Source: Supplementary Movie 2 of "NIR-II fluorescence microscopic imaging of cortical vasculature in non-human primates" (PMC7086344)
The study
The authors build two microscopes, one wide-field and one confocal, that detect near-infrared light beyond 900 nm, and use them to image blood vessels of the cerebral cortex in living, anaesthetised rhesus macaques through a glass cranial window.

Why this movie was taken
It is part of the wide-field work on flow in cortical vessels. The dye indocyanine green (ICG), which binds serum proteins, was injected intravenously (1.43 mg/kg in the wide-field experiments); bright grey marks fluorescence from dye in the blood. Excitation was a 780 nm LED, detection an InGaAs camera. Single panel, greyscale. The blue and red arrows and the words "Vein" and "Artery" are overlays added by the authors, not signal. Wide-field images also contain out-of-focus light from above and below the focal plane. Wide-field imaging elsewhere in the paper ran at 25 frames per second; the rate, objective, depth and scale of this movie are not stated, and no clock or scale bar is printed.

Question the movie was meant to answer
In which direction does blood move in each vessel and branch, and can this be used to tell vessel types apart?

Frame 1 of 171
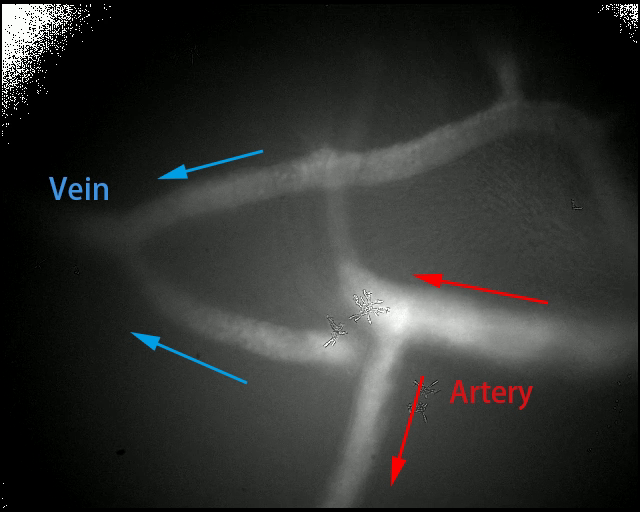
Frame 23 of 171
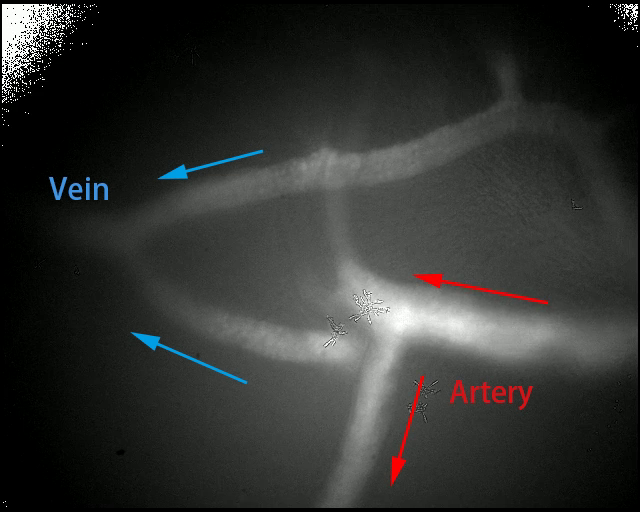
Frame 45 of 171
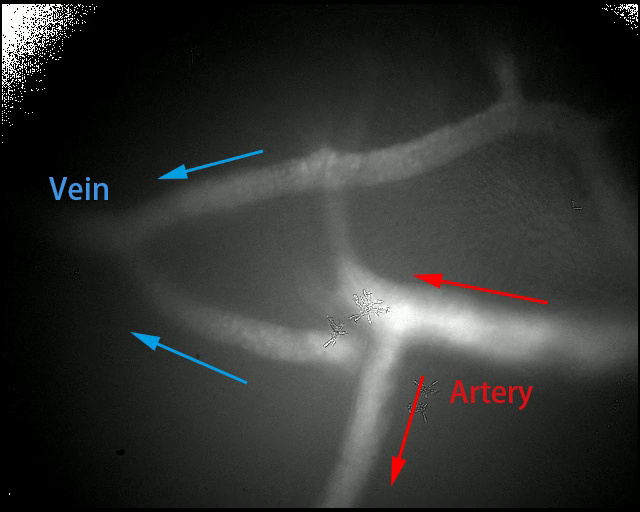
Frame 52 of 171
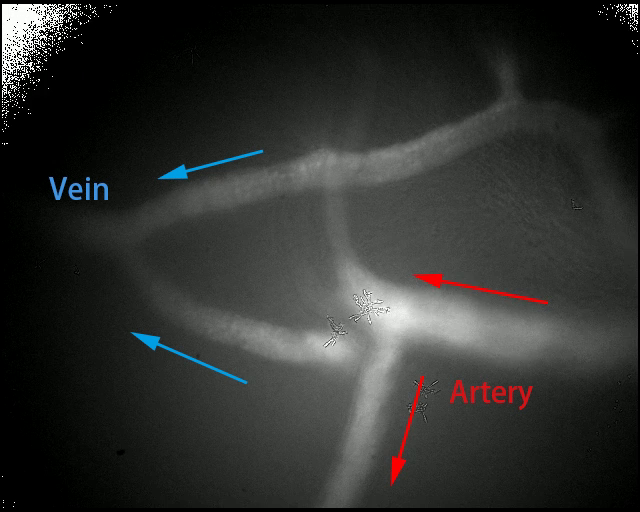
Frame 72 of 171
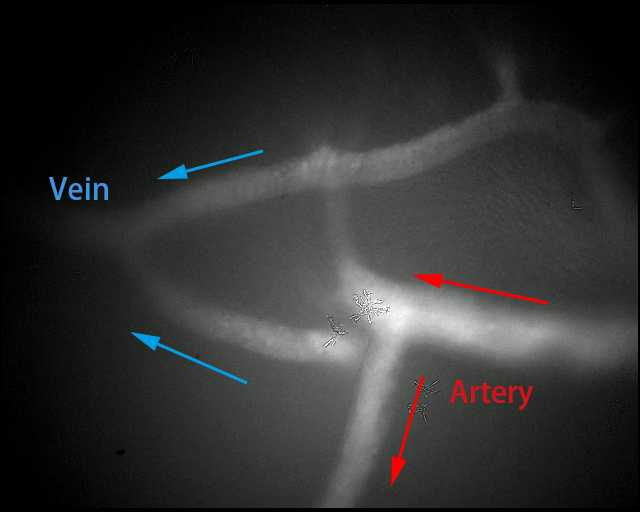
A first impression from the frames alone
The brightening travels along the artery more slowly than a pressure wave should, yet faster than the fine texture. Seen: at every beat the upstream trunk brightens first, the fork about one frame later and the descending branch about half a frame after that. Fine texture in the trunk shifts only about half a trunk width per frame. Known: arterial pressure waves travel at metres per second and should look simultaneous over a short vessel. Inference: the front may be carried by the fast central stream, while the trackable texture reflects slower blood near the wall. It may instead be a local red cell response that lags flow acceleration by different amounts along the vessel. Texture speed could also be underestimated by aliasing. If the front is carried with the blood, its delay gives arterial velocity without tracking any particle.

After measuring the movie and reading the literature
Each heartbeat's brightening creeps slowly down a brain artery
In one dye-filled monkey brain artery, the brightening at each heartbeat appears first upstream and reaches the fork about one and a half video frames later, roughly 2 mm/s if 25 frames per second is assumed: far slower than a pressure wave, and in the trunk about four times faster than the fine grain that can be tracked there.

What is missing comes first. Nothing here measures core blood speed independently, the movie has no frame clock, and the only other vessel that could be tested (Movie 3) shows no delay over 180 px. The claim is about one artery in one movie.

Within that artery the delay is solid. After correcting a two-state display offset, the right edge brightens before mid-trunk in 16 of 17 beats, and points further down the trunk and in the branch brighten later in 17 of 17. The branch follows the fork by 0.62±0.11 frame, or 1.40±0.19 once flanking scattered light is subtracted. Over the distal trunk the front covers about 110 px per frame, about 2.2 mm/s with the scale bar of Supplementary Fig. 2 and an assumed 25 frames per second. Arterial pressure waves are about a thousandfold faster (established knowledge). Row readout and image motion do not explain it.

The fine grain is slower on the trunk axis: 24 px per frame (22-28), downstream in 16 of 16 blocks, with shifts growing with frame lag. The first reader's 'faster than the texture' holds there. It should not be extended: in the branch the background-subtracted front is near 58 px per frame against 40 for the grain, and off-axis strips gave no usable speed.

The cause is open. Wall expansion is not the source, since the apparent width shrinks at 7 of 7 positions as the core brightens. In the beat displayed, bright and then dark tongues slide along the axis, and the delay keeps growing along the branch. Transport by the core stream, smeared by its velocity profile, explains these. Against it, troughs shift much less than peaks, amplitude drops from about 9% to 2-3%, the lower trunk edge shows no distal rise delay, the front is not measurably faster in systole, and smoothing without travel fits almost equally well (R2 0.946 vs 0.949; 0.894 vs 0.906). A local red-cell response that lags more downstream is a close rival. Waveform mixing fits worse; out-of-plane bending is untested.

The paper uses this movie only for flow direction; Supplementary Figs 3-5 show other fields or another cardiac signal. Slow heartbeat fronts are known in retina: 0.35 mm/s in mouse capillaries, consistent with blood speed, and 1-10 mm/s in human vessels, read as flexural waves. What remains new is the case: dye, primate cortex, a larger artery, with grain speed in the same vessel. Its use as a velocimeter is not yet justified; several hundred frames per second, a clock and line-scan red-cell speed would decide.

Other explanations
1. Local red-cell or shear response whose lag lengthens along the vessel, no transport. About 35%. For: lowpass-only fit nearly as good; troughs shift little; core brightening; a simulation describes parabolic aggregates with hysteresis in pulsatile flow (PMC8113559). Against: no clear reason for the steep distal gradient or the sliding tongue. Untested: needs red-cell imaging.
2. Overlap of out-of-focus light from vessels with different fixed phases. About 11%. For: lag rises where amplitude falls; background pulses with lag about 0.7 frame; two components hold 98% of the trunk variance (a short delay would do that too); the fork delay changes when flank light is subtracted. Against: mixing upstream and branch waveforms fits S=160-220 poorly (R2 0.70-0.79); delays at S=160-200 survive flank subtraction (17 of 17). A hidden deep vessel is not excluded.
3. Slow flexural tube wave (1-10 mm/s in retinal vessels, PMC10284541). About 7%. For: speed. Against: centre line moves only 0.03-0.53 px per pulse SD and changes sign along the trunk. Out-of-plane bending untested.
4. Row readout. <2%: background from rows about 90 to 450 shares one lag, 0.65-0.75 frame, apart from one right-edge point at 0.55.
5. Motion, focus, display offset. <3%: rigid shift SD about 0.01 px (though correlated with the pulse, r -0.71 in x), sharpness SD 0.7%.
6. Ordinary pressure wave or dilation alone. <1%.
7. Grain speed as aliasing: the shift grows with frame lag, against aliasing; selection of slow blood by blur remains.

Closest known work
Nearest opened: PMC11460669, STOC-T in mouse retina. Same: heartbeat optical signal travelling along a vessel at 0.35 mm/s, which they call consistent with blood speed. Differs: label-free OCT, capillaries; their larger vessels pulse almost at the same time. Left as new: dye fluorescence, primate cortex, a larger artery, and grain speed compared in the same vessel.
PMC10284541 (opened): fronts of 1-10 mm/s in human retinal vessels by laser Doppler holography, explained as flexural waves; it cites other values of 0.4, 6.4, 20-30 and 620 mm/s. Same: front far too slow for a pulse wave. Differs: signal, organ, mechanism.
PMC8113559 (opened): simulated parabolic red-cell aggregates with hysteresis in pulsatile flow; mechanism only.
PMC9191662 (opened): kilohertz two-photon in mouse cortex, pulsatile arteriole flow up to 49 mm/s; no intensity front in the passages read.
PMC7086344: source paper. Not opened: PMC11599586, PMC12710786 (retinal vein pulse waves; titles and abstracts only).

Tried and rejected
- Row readout: rejected.
- Rigid motion and focus as the source: rejected by size.
- Two-waveform mixing: poorer fit.
- Scattered trunk light making the delay: subtracting flanks leaves S=160-200 unchanged and lengthens the branch delay, but lowers the fork value from 1.08 to 0.75.
- Wall dilation: apparent width falls when the vessel brightens.
- Faster front in systole: not found.
- Beat interval or amplitude setting the delay: weak at most.
- First texture correlations were dominated by fixed pattern; redone with static pattern removed and bootstrapped. Upper and lower strips still gave no usable speed.
- First Movie 3 lags were contaminated by display flicker, redone.
- Beat intervals vary from 7 to 12 frames: arrhythmia or dropped frames, unresolved; mm/s values depend on it.
- My earlier '17 of 18' included a spurious trough; replaced by 17 clean beats.

